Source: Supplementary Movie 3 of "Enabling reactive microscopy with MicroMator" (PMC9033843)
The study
The authors present Python software that lets a microscope experiment adapt while it runs, and test it on bacteria and budding yeast. In one application they use light to steer the level of a fluorescent protein in yeast, comparing several control strategies.

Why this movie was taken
It shows the open-loop strategy, in which a light pattern is computed beforehand from an average-cell model and applied to all cells, without feedback. The Saccharomyces cerevisiae strain (IB44) constitutively expresses the light-responsive transcription factor EL222, which drives mScarletI from an EL222-responsive promoter. Cells grow as a monolayer in a microfluidic plate at 30 °C under a 63x objective. Single panel: bright field in grey, overlaid with mScarletI fluorescence in red. The topmost 10% of the field is not illuminated for fluorescence because the micromirror device does not cover it. For the control experiments, the methods give bright field every 3 min and fluorescence every 6 min; no clock or scale bar is visible in the frames supplied.

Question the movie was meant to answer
How does mScarletI fluorescence behave over time, across the population and in individual cells, under one precomputed light pattern?

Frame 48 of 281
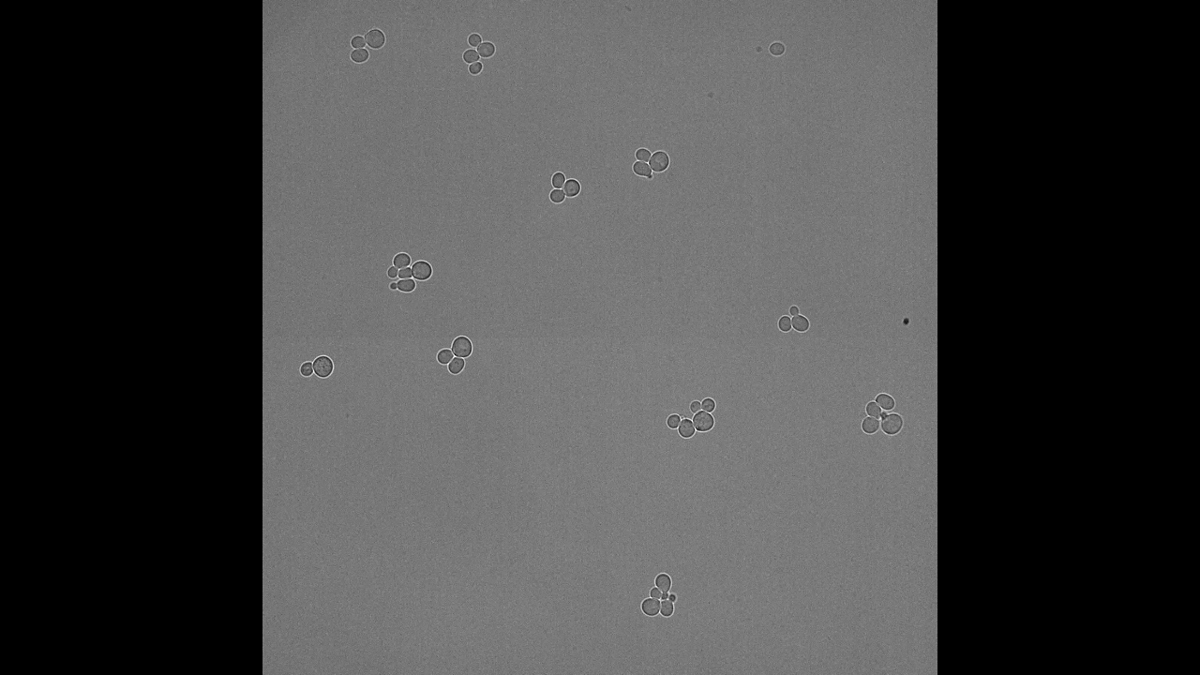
These budding yeast carry a light-operated gene switch, and so far it has produced no mScarletI that the overlay can show. In every cell, constitutively made EL222 should sit in the dark as an inactive monomer. From other work, blue light opens its LOV domain, freeing it to dimerize and bind its promoter; it reverts within seconds to minutes once the light stops. mScarletI responds far more slowly, because it must be transcribed, translated and matured over tens of minutes. As a stable protein, it is then lost mainly by dilution as cells grow and divide.

Open-loop control relies on an average-cell model of this balance, so differences in EL222 level, expression capacity or growth go uncorrected. The experiment asks how far the population and individual cells diverge under one shared light pattern.

The founders are healthy and proliferating: most sit in clusters of two to six bodies, with large, probably older, cells touching smaller daughters and several small buds. Cells show only bright-field contrast, consistent with an uninduced promoter or with reporter still too scarce or immature to detect. The colonies nearest the top edge lie in or near the strip without fluorescence illumination, so their darkness alone cannot report expression.

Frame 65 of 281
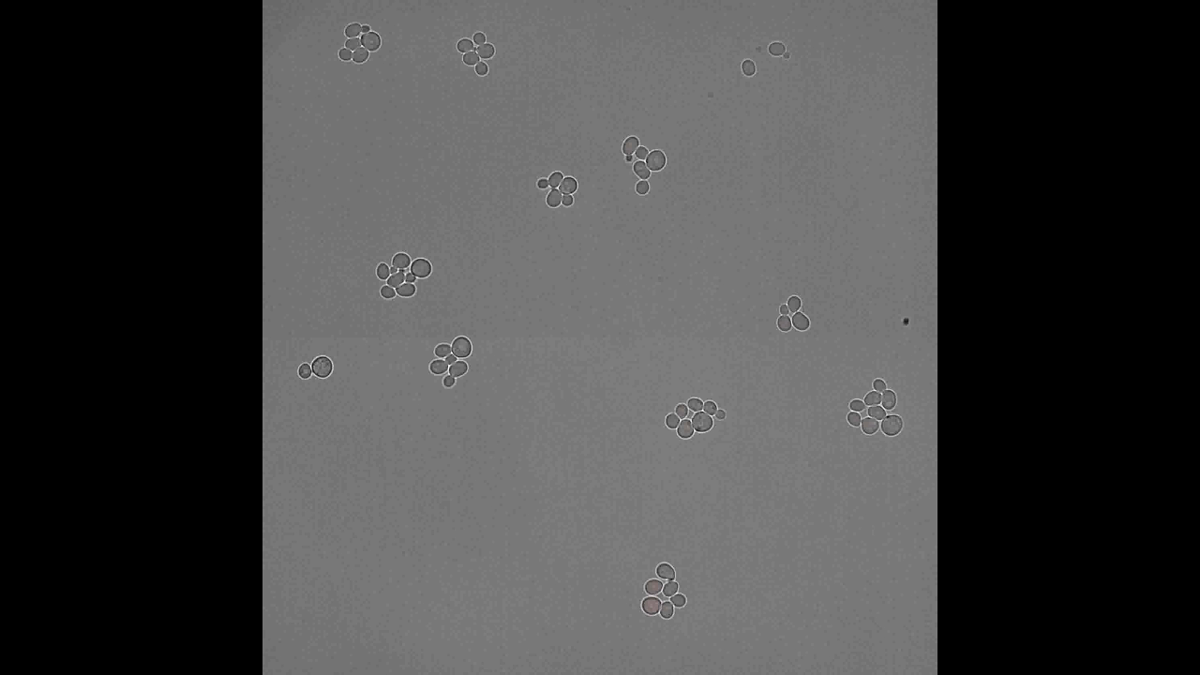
The gene switch has probably begun to deliver: mScarletI is now just detectable in a few cells, most clearly in two touching cells of the lowest colony, a large one and a smaller neighbour that has enlarged since the last note. Fainter signal is present in single cells of the small central, rightmost and upper central colonies. A trace builds in the lowest colony over the preceding few frames and then steps up, probably partly because weak colour is lost in movie compression, so the exact onset is uncertain. EL222 was presumably activated earlier, with transcription, translation and fluorophore maturation causing the delay; in yeast, mScarlet-I maturation alone has a half-time of about 31 min [PMC8938947]. Sisters in the same colony remain dark, an early hint of cell-to-cell differences, though near the detection limit small differences look all-or-none.

Growth continues, diluting reporter as it accumulates. The rightmost colony went from five bodies, including a bud, to eight, and many others budded. The far-left pair barely changed, so proliferation is also uneven. Near the top edge, the lone cell began a bud; its detached neighbour appeared abruptly and probably drifted in.

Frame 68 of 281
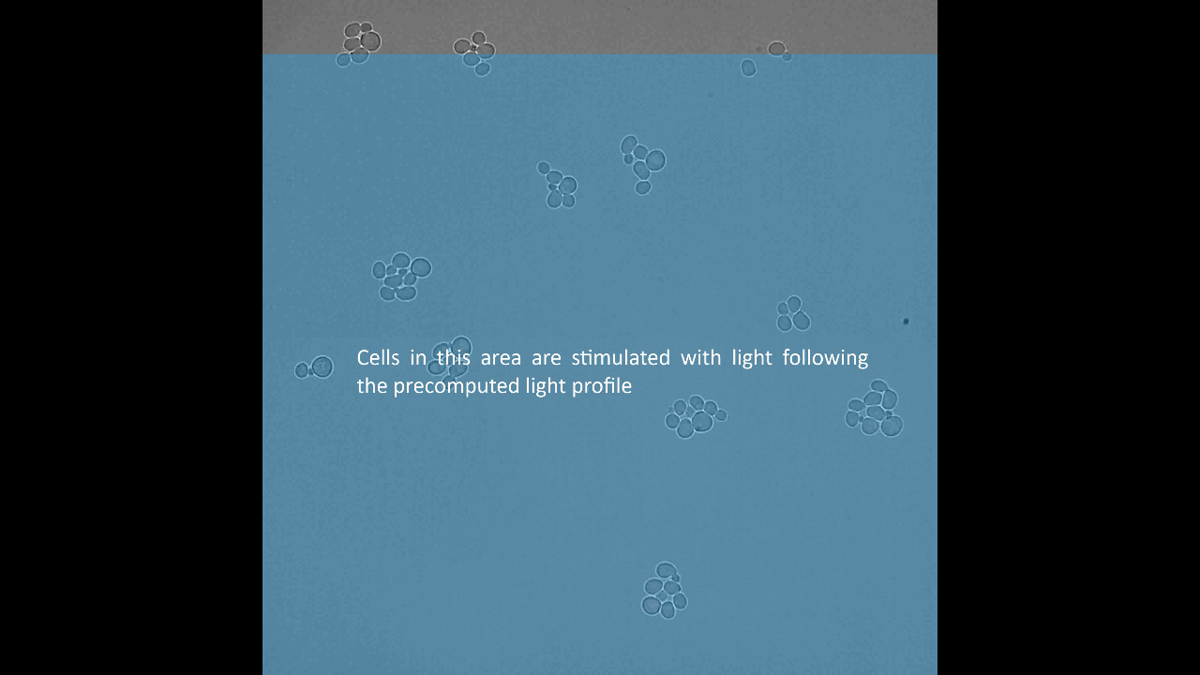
The whole region below the top strip is marked as receiving the precomputed light, so EL222 there should now cycle between active dimer and inactive monomer in step with the pulses. The overlay does not show whether light starts at this moment. mScarletI was still faintly visible in the two touching cells of the lowest colony just before the overlay came on, which supports a real signal. If illumination begins only now, that signal would instead reflect promoter leak, stray light or autofluorescence. The overlay hides weak reporter, so expression cannot be compared here.

The strip escapes stimulation as well as fluorescence imaging. The upper colonies straddle its edge, so close relatives may receive different inputs, and cells pushed across it would change regime.

Growth continues: the far-left pair, slow until now, has a bud between its cells, and the lowest and rightmost colonies have new small buds. A small cell in the upper central colony has been displaced outward, probably pushed by growing neighbours.

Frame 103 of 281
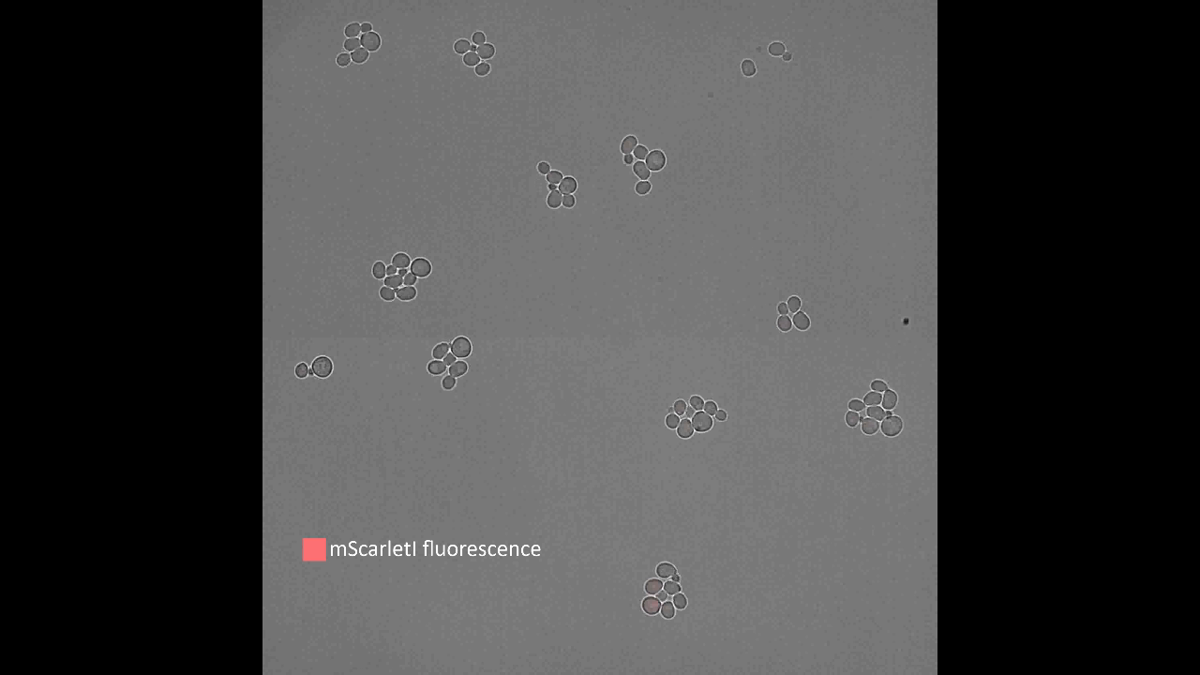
The yeast have not visibly advanced: every cell and bud keeps its position and size, so the movie is held on one time point, and the interval says nothing about growth or induction speed.

With the stimulation overlay gone, the same moment shows a switch just beginning to deliver. mScarletI is clearest in the two touching cells of the lowest colony and present, more weakly, in the cell at that colony's lower edge, in two cells on one flank of the rightmost colony, in two of the small central colony, and in one of the upper central colony. As this is the same moment, it does not independently confirm the signal.

Reporter level does not simply follow cell size, since several of the largest cells, including those of the rightmost colony and the far-left pair, remain dark. Colony-mates well below the top strip should receive nearly the same light, so their differences probably reflect EL222 level, promoter-firing noise or expression history, which a shared precomputed pattern cannot correct.

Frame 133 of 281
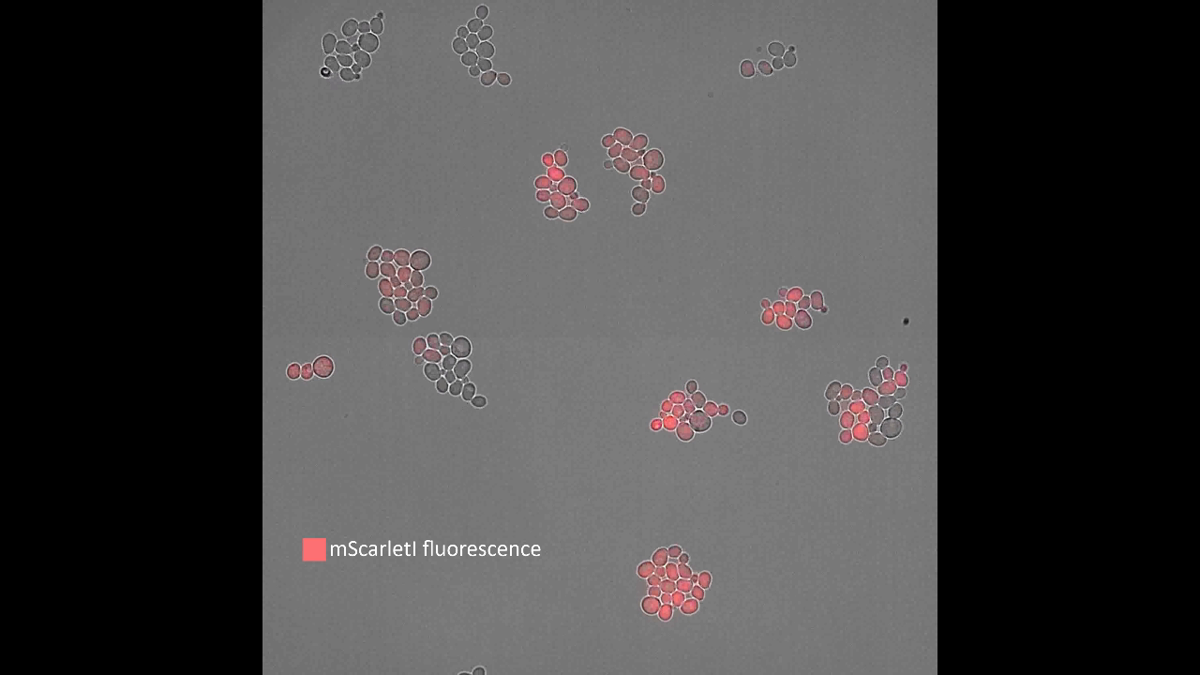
The switch has now turned on across most of the illuminated population. mScarletI rises steadily while cell number more than doubles in the lowest colony (8 to about 20 bodies), so synthesis is outpacing dilution by growth. The first weak signals led into this rise, which supports them as real reporter. The far-left pair and its growing bud joined the same wave soon after, so its large dark cell was never unresponsive.

Divergence is growing too. The lowest colony is nearly uniform, but the rightmost is a mosaic: strong expressers spread from the few cells that lit first, while its largest cell stays dark. The colony beside the far-left pair remains mostly dark, with a few cells on one flank responding late. Such clustering suggests expression state runs in families, probably through inherited EL222 or reporter, and a shared light pattern cannot correct it. A dark end cell has also broken away from the small central colony, whose other flank is among the brightest.

Colonies in the top strip grow but stay dark, except for weak signal in their lowest cells, probably at the light boundary.

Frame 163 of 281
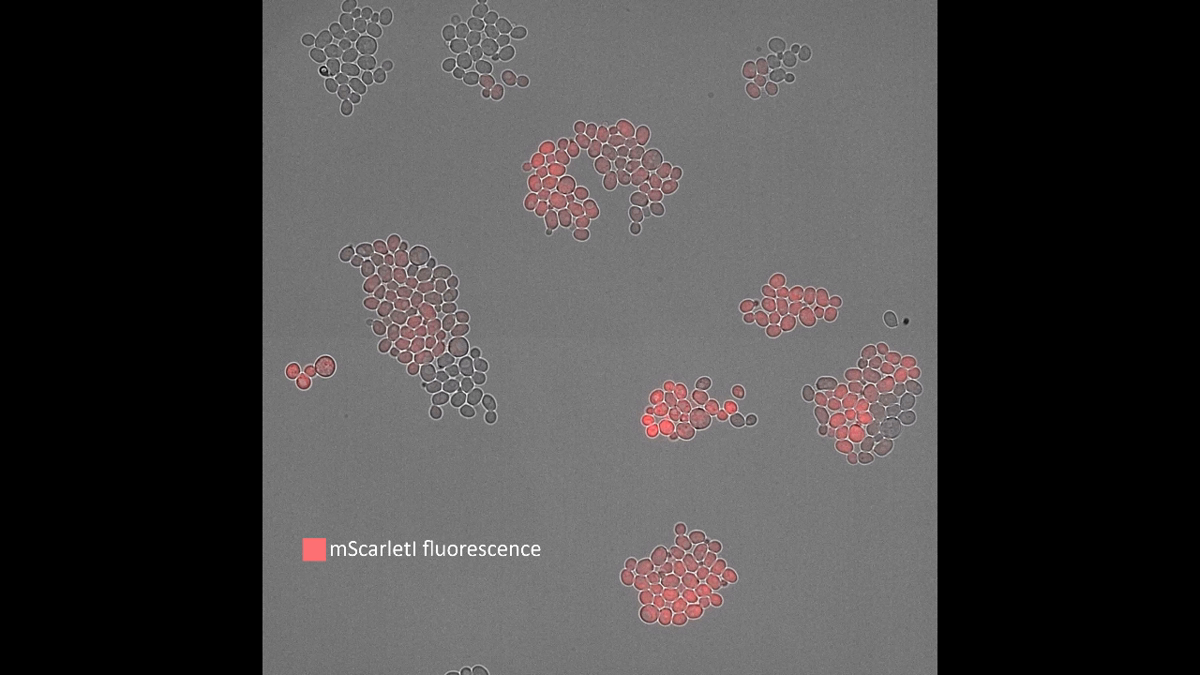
Growth has caught up with reporter production: mScarletI rises briefly, then levels off and falls in the fast-growing colonies. The lowest colony goes from about 20 cells to nearly 40 and ends about a quarter dimmer per cell area than at its peak, a third of the way through the interval; the strongest expressers of the rightmost colony fade too. Because mScarletI is stable, division spreads it among more cells once synthesis slackens, probably because the precomputed pattern now delivers less light. The lowest colony's summed signal still creeps up by about 15% while its area grows by half after the peak, so production has slowed rather than stopped. The far-left group gains only about one cell and loses far less signal, which favours dilution over photobleaching as the main cause.

Differences persist across generations. Much of the colony beside the far-left group multiplies while dark, even after merging with its brighter neighbour, and the dark cell that broke away from the small central colony produces a dark daughter. Poor expression therefore does not reflect arrested growth; inherited low EL222 or a weakly responsive promoter is possible. A dark cell that appeared abruptly near the right edge probably drifted in.

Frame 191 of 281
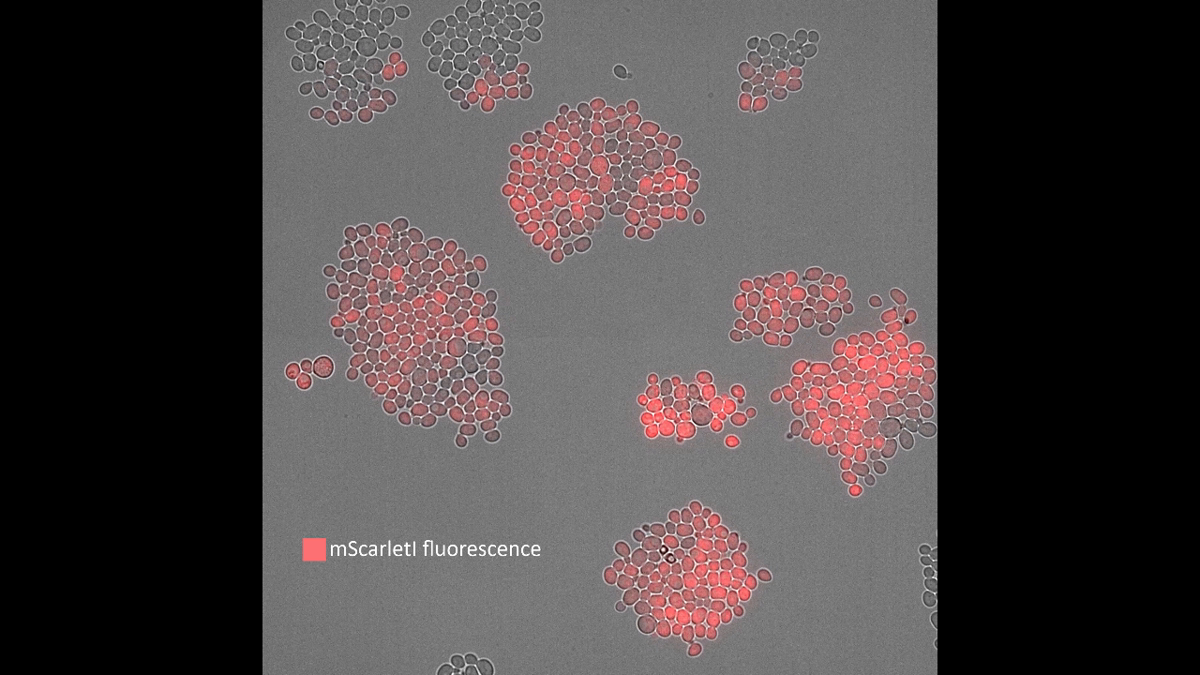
Reporter synthesis has resumed after the lull. mScarletI thins slightly further through about the first third of the interval, turns gradually, then climbs sharply in most illuminated colonies while they roughly double in cell number, so production must be well ahead of dilution. The near-synchronous rise points to a shared cause, probably a stronger phase of the precomputed light that began earlier, given the expression delay.

Many formerly dark cells now respond, including the lower tail of the colony beside the far-left group, so low expression was not fixed in them; slow induction fits better. The sector around the rightmost colony's largest cell still stays dark. The lowest colony, once nearly uniform, now has a brighter lower-right half, so spread grows with induction; family differences or uneven light across the field could both produce this. The far-left four cells do not multiply, and brighten only weakly and near the end, perhaps because their biosynthesis has slowed.

Outgrowth from the top colonies carries cells toward the light boundary, and their lowest cells now express mScarletI while relatives above stay dark.

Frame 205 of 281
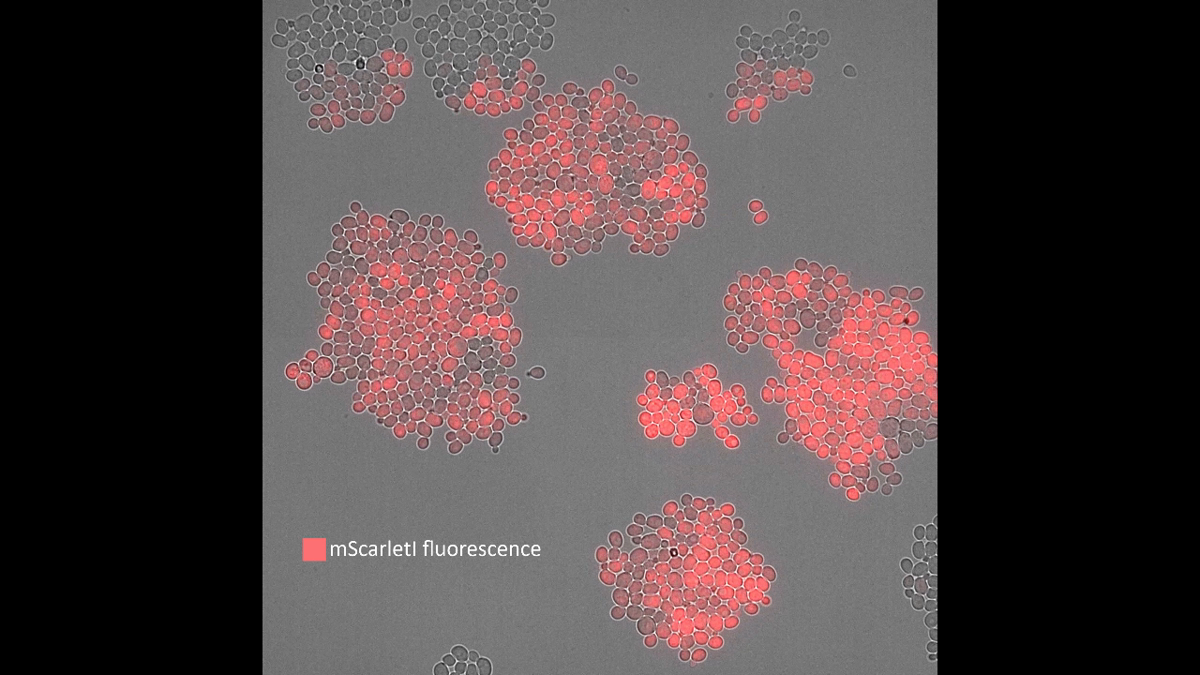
Reporter synthesis is still outrunning dilution. mScarletI keeps climbing through the illuminated colonies although nearly all add cells. The rightmost colony gains most, by about 40% per cell area, while the weaker left colony gains proportionally more, about 55%; the lowest and upper central colonies gain less. The rightmost colony's brightest cells are near the display's limit, which would hide further gain. The continued rise fits sustained or recent EL222 activation, with maturation still adding signal.

Late responders keep appearing: in the upper central colony, the weak wedge and its large cell gain signal, and the far-left cells, which lagged, now brighten clearly and bud again. By contrast, the large cells in the rightmost colony and its small central neighbour stay weak, so spread persists under the shared light.

Expansion is now erasing colony boundaries. The rightmost colony fuses with the one above it, and the left colony reaches the bright far-left cells, so proximity no longer implies kinship. The multiplying group at the right edge is still almost entirely dark, with one cell just becoming visible, and the one at the bottom edge is dark, perhaps because they grew partly outside the illuminated area, though slow response is possible. A newly arrived mScarletI-positive cell, probably detached from an illuminated colony, becomes a pair.

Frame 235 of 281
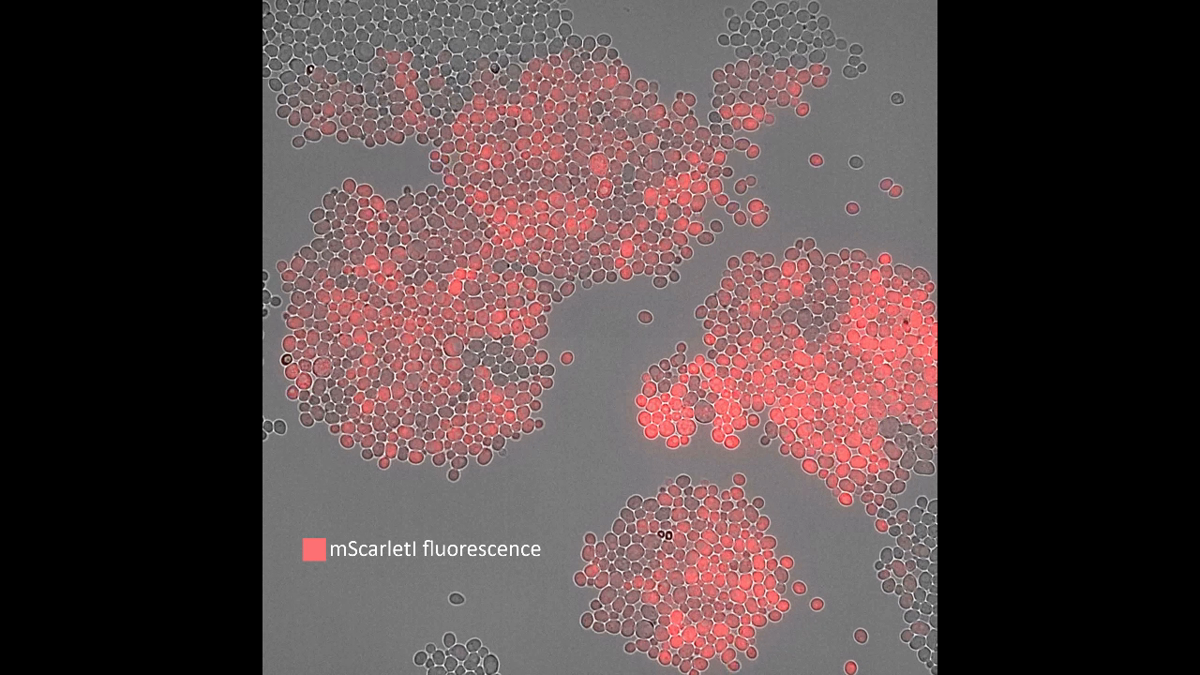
Dilution has overtaken synthesis again, though less strongly than in the first lull. mScarletI holds or edges up at first, then falls by roughly a tenth per cell area across the field while colonies keep adding cells; the loss is steepest in the left half of the lowest colony and slight in the left and upper central ones. As before, the near-shared timing suggests the precomputed pattern has eased, with a delay while existing mRNA and maturing protein run out. In the upper central colony, two large cells with no obvious expansion stay bright as their smaller neighbours dim, which favours dilution. The large far-left cell dims without enlarging, however, so passage of reporter to its buds, bleaching or turnover may also contribute.

The spread survives: the rightmost colony keeps its strongest expressers near the display limit, while its large cell and the left colony's weak sector stay dim. The right-edge group switches on cell by cell, beginning well before it touches the bright colony, so mixing cannot explain its first positive cells; late induction or growth into the light can. The bottom-edge group remains almost dark.

Growth fuses the upper, central and left colonies, and joins the small central neighbour to the rightmost one. More single cells appear, probably detached and carried in by flow.

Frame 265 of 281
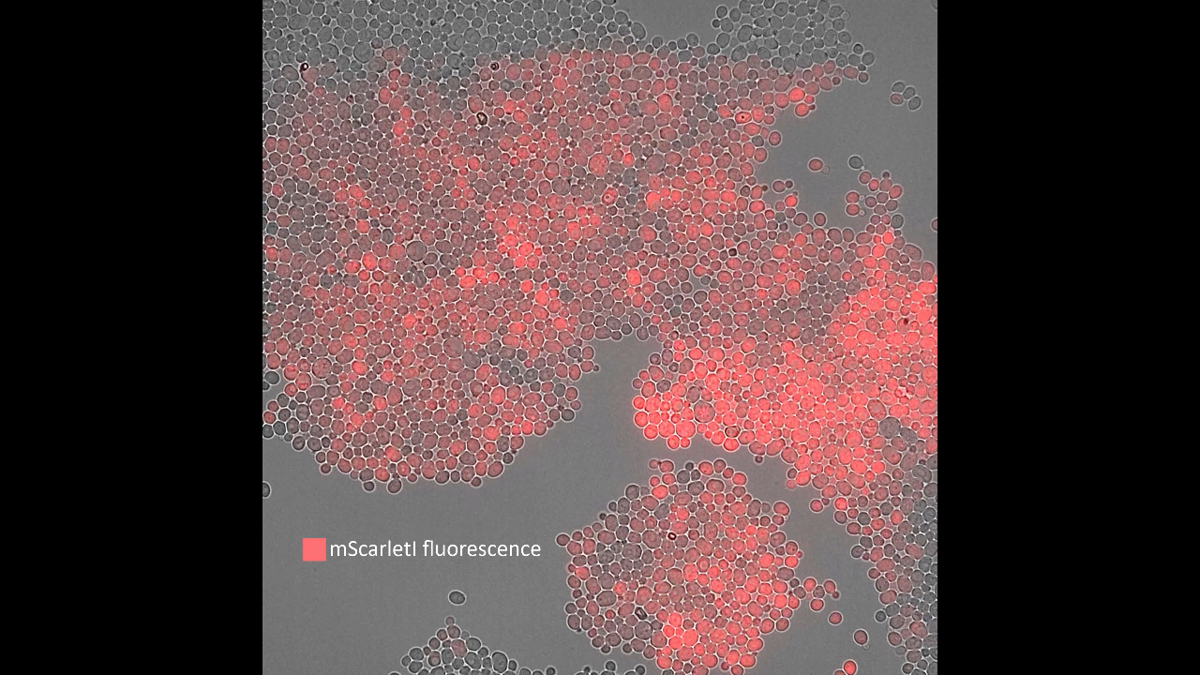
Reporter synthesis has come back into balance with growth. mScarletI per cell stops falling through the left, upper central and rightmost masses and edges up slightly before settling, while cells keep multiplying, so production continues at about the rate of dilution. The left half of the lowest colony alone still thins. The strongest expressers of the rightmost colony and of the lowest colony's lower-right half stay bright through this growth, so they must still be making reporter, although display saturation may hide changes. In the upper central mass, two large, non-expanding cells fade while their neighbours hold, and one develops a dark-rimmed inclusion; dilution cannot explain this, so bleaching, turnover or declining health is likely there.

Slow induction continues in some weak cells. The large cell of the rightmost colony's small neighbour gains signal strongly, and the left colony's dark sector lightens slightly. More of the right-edge group becomes faintly positive, partly by mixing with the adjoining bright colony. A family in the bottom-edge group, previously almost dark, also turns on beside dark relatives, which favours delayed induction over permanent unresponsiveness.

The left, upper and rightmost colonies now form one sheet, absorbing the single cell between them. Its sharp dark upper limit partly reflects missing fluorescence imaging: cells pushed into the strip could carry stable mScarletI unseen.

